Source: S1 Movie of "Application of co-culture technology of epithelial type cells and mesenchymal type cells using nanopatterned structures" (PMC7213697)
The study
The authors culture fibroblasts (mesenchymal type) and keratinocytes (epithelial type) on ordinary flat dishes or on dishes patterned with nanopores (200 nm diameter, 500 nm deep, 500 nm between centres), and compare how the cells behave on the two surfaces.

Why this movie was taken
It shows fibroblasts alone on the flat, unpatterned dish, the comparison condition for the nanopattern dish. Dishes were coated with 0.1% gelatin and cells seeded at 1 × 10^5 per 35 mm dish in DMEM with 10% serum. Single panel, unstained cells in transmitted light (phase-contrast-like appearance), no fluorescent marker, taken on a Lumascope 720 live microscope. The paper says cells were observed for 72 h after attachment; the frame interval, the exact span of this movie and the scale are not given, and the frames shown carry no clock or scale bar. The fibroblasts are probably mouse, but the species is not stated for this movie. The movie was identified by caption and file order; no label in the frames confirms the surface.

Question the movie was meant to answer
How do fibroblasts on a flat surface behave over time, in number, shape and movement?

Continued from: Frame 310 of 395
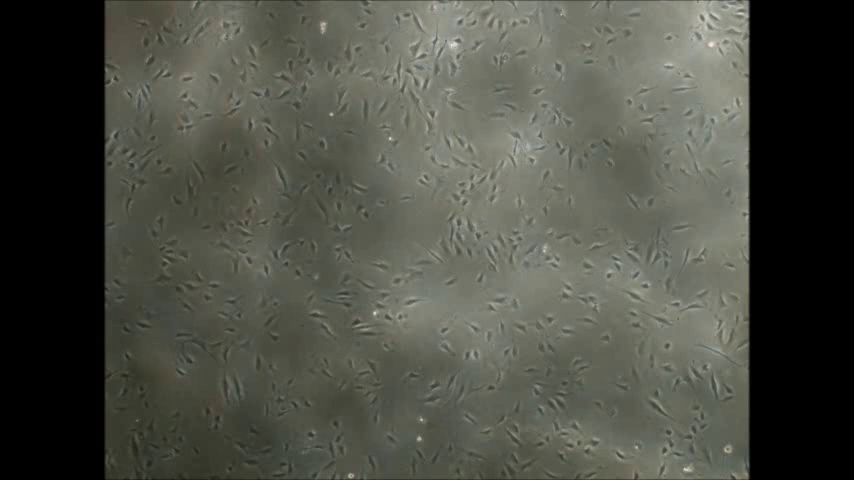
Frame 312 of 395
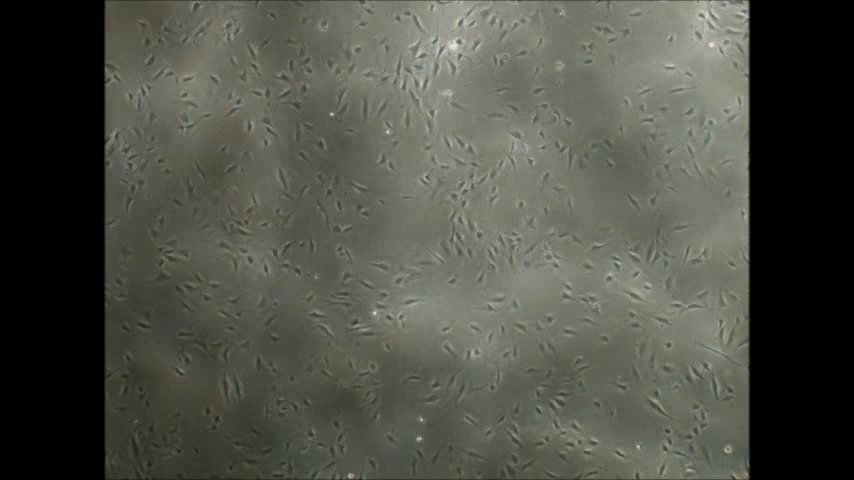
The fibroblasts barely travel over these two frames, but a few rounded cells change state, as expected if they pass through mitosis out of step. Near the top left, the double body last read as cleaving has lost its brightness, leaving a small, dull, ringed cell. Daughters starting to flatten would lose brightness this way, but two separate cells are not resolved, so that division remains probable. In the upper half, right of centre, a pale rounded body replaces a dark flattened cell, and another, broader one lies among the spindles above centre. Both could be losing adhesions at mitotic entry, though loose cells drifting in just above the layer would look equally hazy.

On the left, one long spindle loses most of its thin upper tail while its body stays put, consistent with myosin II-driven retraction. The video also refreshes here, so the speed of these changes is uncertain. Neighbouring groups keep their arrangement, and density is unchanged.

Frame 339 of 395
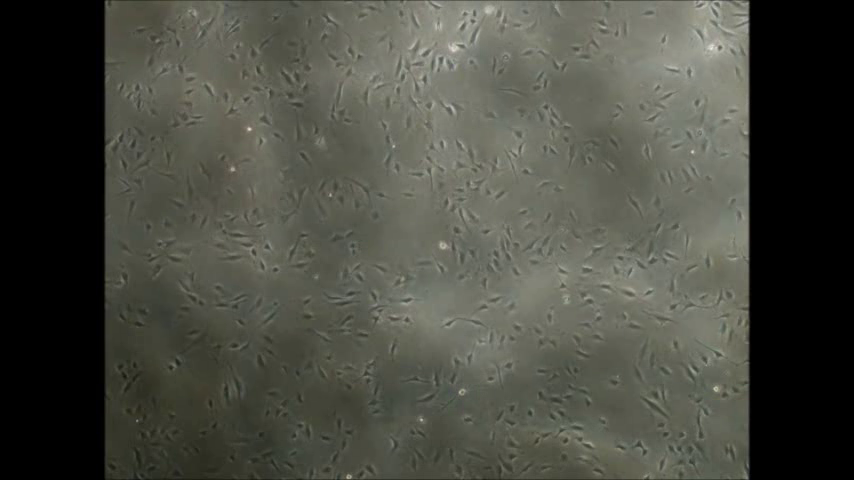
The fibroblasts are dividing out of step, and one on the left now runs through most of mitosis. A sharp sphere there becomes two small bodies, turns dull and irregular, and leaves flattened cells at its site, including a long, thin one. That order fits metaphase rounding, actomyosin cleavage and daughters rebuilding adhesions. Below centre on the left, another cell turns pale, sharpens, doubles, then gives way to flattened cells. On the upper right, the pale body stays in place and is then replaced by two small dark cells lying side by side, so it was an attached cell that divided rather than a loose one drifting past.

Nearby on the left, a spindle that had barely moved is replaced by a sharp bright body, and a hazy body below it sharpens too. Both are probably at mitotic entry, but neither has yet divided.

A fibroblast now spans part of the bare patch as a long arch, probably pulled between opposing protrusions, while the patch stays mostly open. Counted cell bodies keep rising slowly, so the field is filling by scattered divisions rather than by an advancing front.

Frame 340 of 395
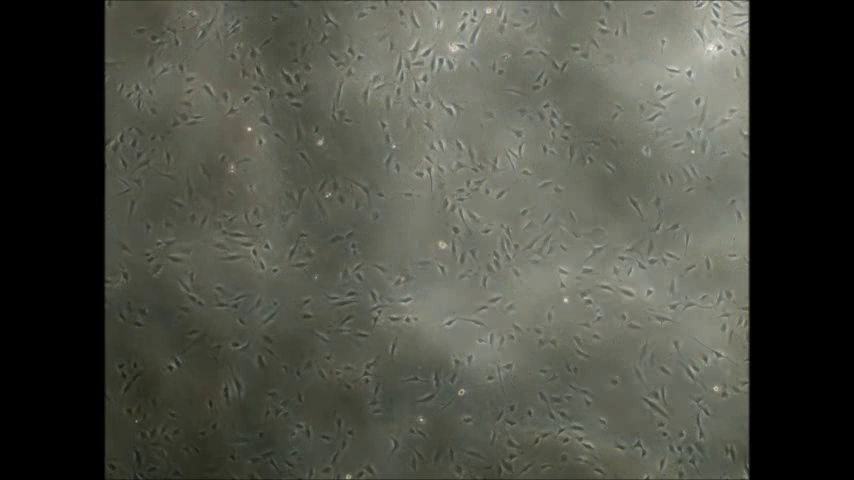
The fibroblasts hardly travel in this single step, but several change state in place, as expected of cells at different stages of mitosis. Toward the upper right, a slender spindle is replaced at the same spot by a pale, ringed, oval cell. Its neighbours, including the row of short parallel spindles, keep their positions, so rounding in place, with adhesions loosening as the cortex stiffens, is more likely than migration.

On the left, the lower of the two cells last read as entering mitosis becomes two bodies, one above the other, consistent with cleavage, while the upper one stays compact. Between there and the centre, a hazy, broad cell contracts into a smaller, brighter body that is still irregular. That is compaction at mitotic entry rather than cleavage. A ringed body right of centre becomes a smaller, sharper sphere, plausibly also by mitotic compaction, although shrinkage in death could look similar.

The video refreshes here, so these changes probably built up over earlier frames. Density is unchanged.

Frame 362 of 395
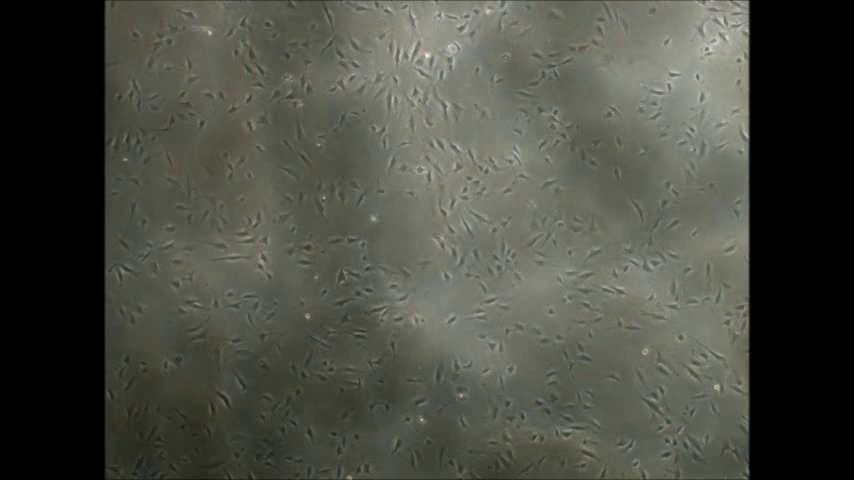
The fibroblasts complete several divisions out of step, with the upper left giving a clear order. There, two neighbouring attached cells round up, compact into bright spheres, hold, become double and then blur into irregular pale bodies, fitting a metaphase hold, actomyosin cleavage and early re-spreading. A third cell just below them, the one that was compacting last time, also holds as a sphere and doubles. All three double in the same step, but the video refreshes there, so their cleavages are only known to fall within a few frames of each other.

Farther left, the cell that had already doubled flattens early, leaving small dark cells. The compact sphere above it dims gradually and ends as small dark cells. Near the centre, a ringed cell doubles and leaves a close pair, and below the bare patch a large ringed sphere doubles and dulls. The sharp sphere right of centre becomes an unequal pair, then small dark cells, which favours division over death. New rounded cells appear elsewhere, so entry into mitosis continues.

On the left, one horizontal spindle lengthens, probably by protrusion or tail stretching. The patch stays largely open, because these daughters mostly spread where their mother stood.

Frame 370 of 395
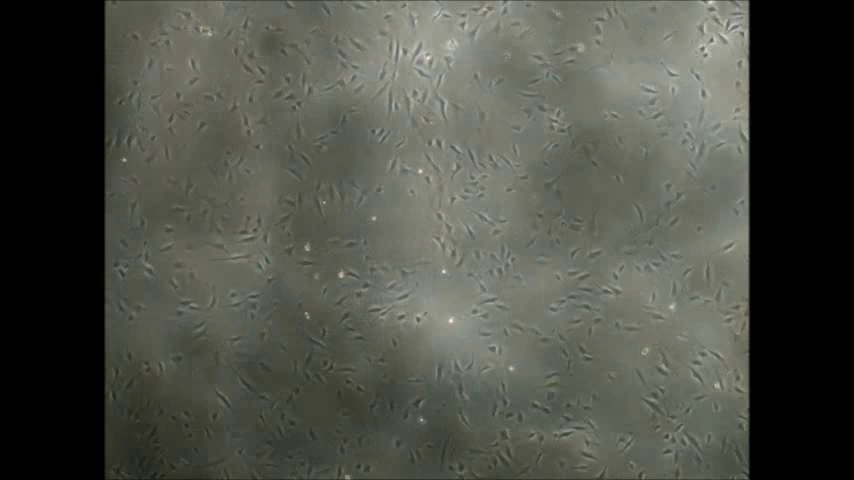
Fibroblasts around the centre are entering mitosis one after another, and the rounding can be followed from attached cells. Above the bare area, a small dark cell becomes a bright sphere early and holds that form. Lower down, a short spindle turns into a pale oval, brightens, then sharpens into a small sphere. Below it, an oblique spindle swells into a ringed oval and becomes a bright sphere only in the last step. Their neighbours stay in place, so disassembling adhesions and a stiffening cortex explain this better than settling debris. In mouse fibroblasts and other cells, the integrin activator kindlin is degraded at mitotic entry, which helps take these adhesions apart (PMC9106588). None of the three has divided yet, so rounding before death remains possible.

Other cells appear further along: the two doubled bodies in the upper left vanish among flattened cells, consistent with daughters re-spreading, and a sphere left of centre in the lower half elongates, perhaps beginning cleavage. Left of centre, a triangular attached cell also rounds into a bright sphere early in the interval, while another sphere simply holds, as a cell in metaphase would. Migration is slight, and eight frames are too few for a change in density.

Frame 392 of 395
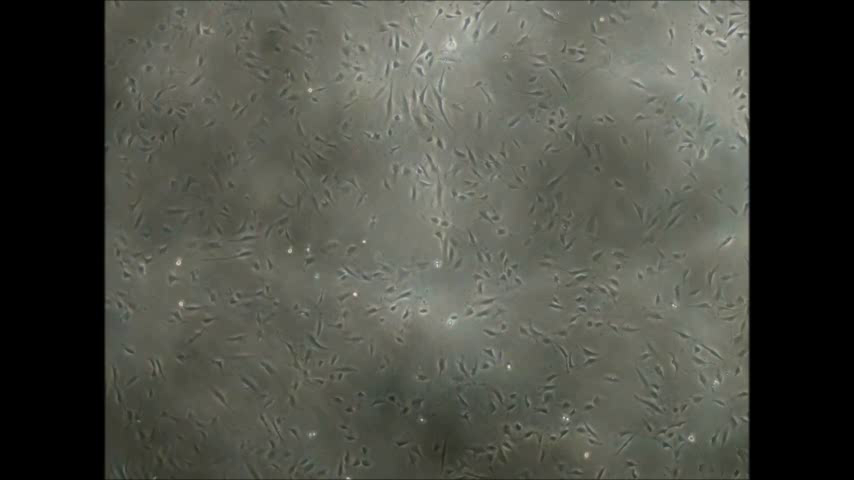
The fibroblasts complete several divisions, and all three cells that rounded around the centre have now progressed. The one above the bare area divides first: it becomes two bodies, dims and is lost among flattened cells. The lowest stays spherical, elongates, then dulls into two unequal rounded outlines, while the one between them holds longest and becomes double only at the end. This staggered order fits separate metaphase holds followed by cleavage and re-spreading.

On the left, the elongating sphere becomes double, then dims, as expected if daughters rebuild adhesions. The two bright bodies left of centre also divide: one stretches into a faint double body, the other becomes two clear spheres and leaves a close pair of dark cells. A pale cell farther left compacts and another rounds beside a horizontal spindle, suggesting continued mitotic entry.

Spindles reorient locally, but bare spaces remain and no coordinated migration emerges. Counted cell bodies are now roughly a fifth more numerous than in the early part of the movie, about what the divisions seen would add, so gains outpace losses in this field.

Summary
These fibroblasts behave as loosely interacting individuals that alternate between adherent crawling and rounded division. In other fibroblasts, integrin adhesions coupled to actin support protrusion and myosin II pulls in the tail; cells partly dismantle these adhesions to round for mitosis (PMC9106588), then daughters re-spread. Frame interval is unknown, so times are frame numbers. At frame 1 the cells were already attached, mostly as spindles or triangles pointing many ways, with bare substrate between them and some spheres already in mitosis. By frames 11–25 several of these spheres had doubled and left paired daughters. From then to the end, attached cells rounded in place, compacted, doubled and re-spread all over the field, out of step. About 100 such divisions can be followed, with no quiet period; each cell stayed bright and rounded for about 20–25 frames. A few round bodies stayed unchanged far longer, so these were probably non-dividing or dead. Between divisions, cells extended and retracted processes and drifted slowly, typically less than a body length in 30 frames. Small side-by-side groups formed, yet the layer remained subconfluent, with bare spaces at frame 392. No coordinated front formed.

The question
The movie answers this for the flat surface, in relative terms. Number: fibroblasts proliferate steadily. Counted cell bodies rise by roughly a fifth from frame 46 to frame 392 (about 10–40%, depending on how faint a cell is counted), which matches about 100 divisions among roughly 450 cells. Shape: they stay mostly spindle-shaped or triangular, reshape continually and round only transiently (frames 1, 182, 392). Movement: it is individual, and displacements of followed cells nearly cancel across the field; small groups align locally and gaps stay open (frames 182, 312, 392). Absolute speed and division time cannot be given without scale and interval. The movie probably covers less than one cell cycle: spread over 72 h, the rounded phase would last over four hours, unusually long for mitosis. The movie alone cannot show how nanopores change any of this.

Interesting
1. Division was under way from the first frames and continued at a broadly even pace (roughly 15–30 rounding episodes per 65 frames). The cells had therefore probably recovered from plating before filming began, or were never synchronised by it. I am confident of the divisions, less so of small changes in pace. EdU pulses or a FUCCI cell-cycle reporter at set times after seeding would test it.

2. Three neighbouring cells in the upper left rounded within a few frames of each other and doubled by the same video refresh (frames 339–356). They could be relatives that inherited similar cycle timing, or a coincidence sharpened by the refresh; confidence is low. Lineage tracking with a histone reporter, compared with randomly chosen neighbours, would distinguish these.

3. Small groups of spindles lay side by side although bare spaces remained. Local alignment rose modestly late (from about 0.25 before frame 231 to 0.28–0.31 in frames 280–392, on a scale where 1 is perfect alignment), while the field as a whole had no preferred direction. Contact alignment, or daughters that stay close after division, could create this. I am fairly sure of the grouping, but not its cause. Orientation correlation against distance, with and without a division block, would separate these, and N-cadherin depletion would test cell–cell adhesion.

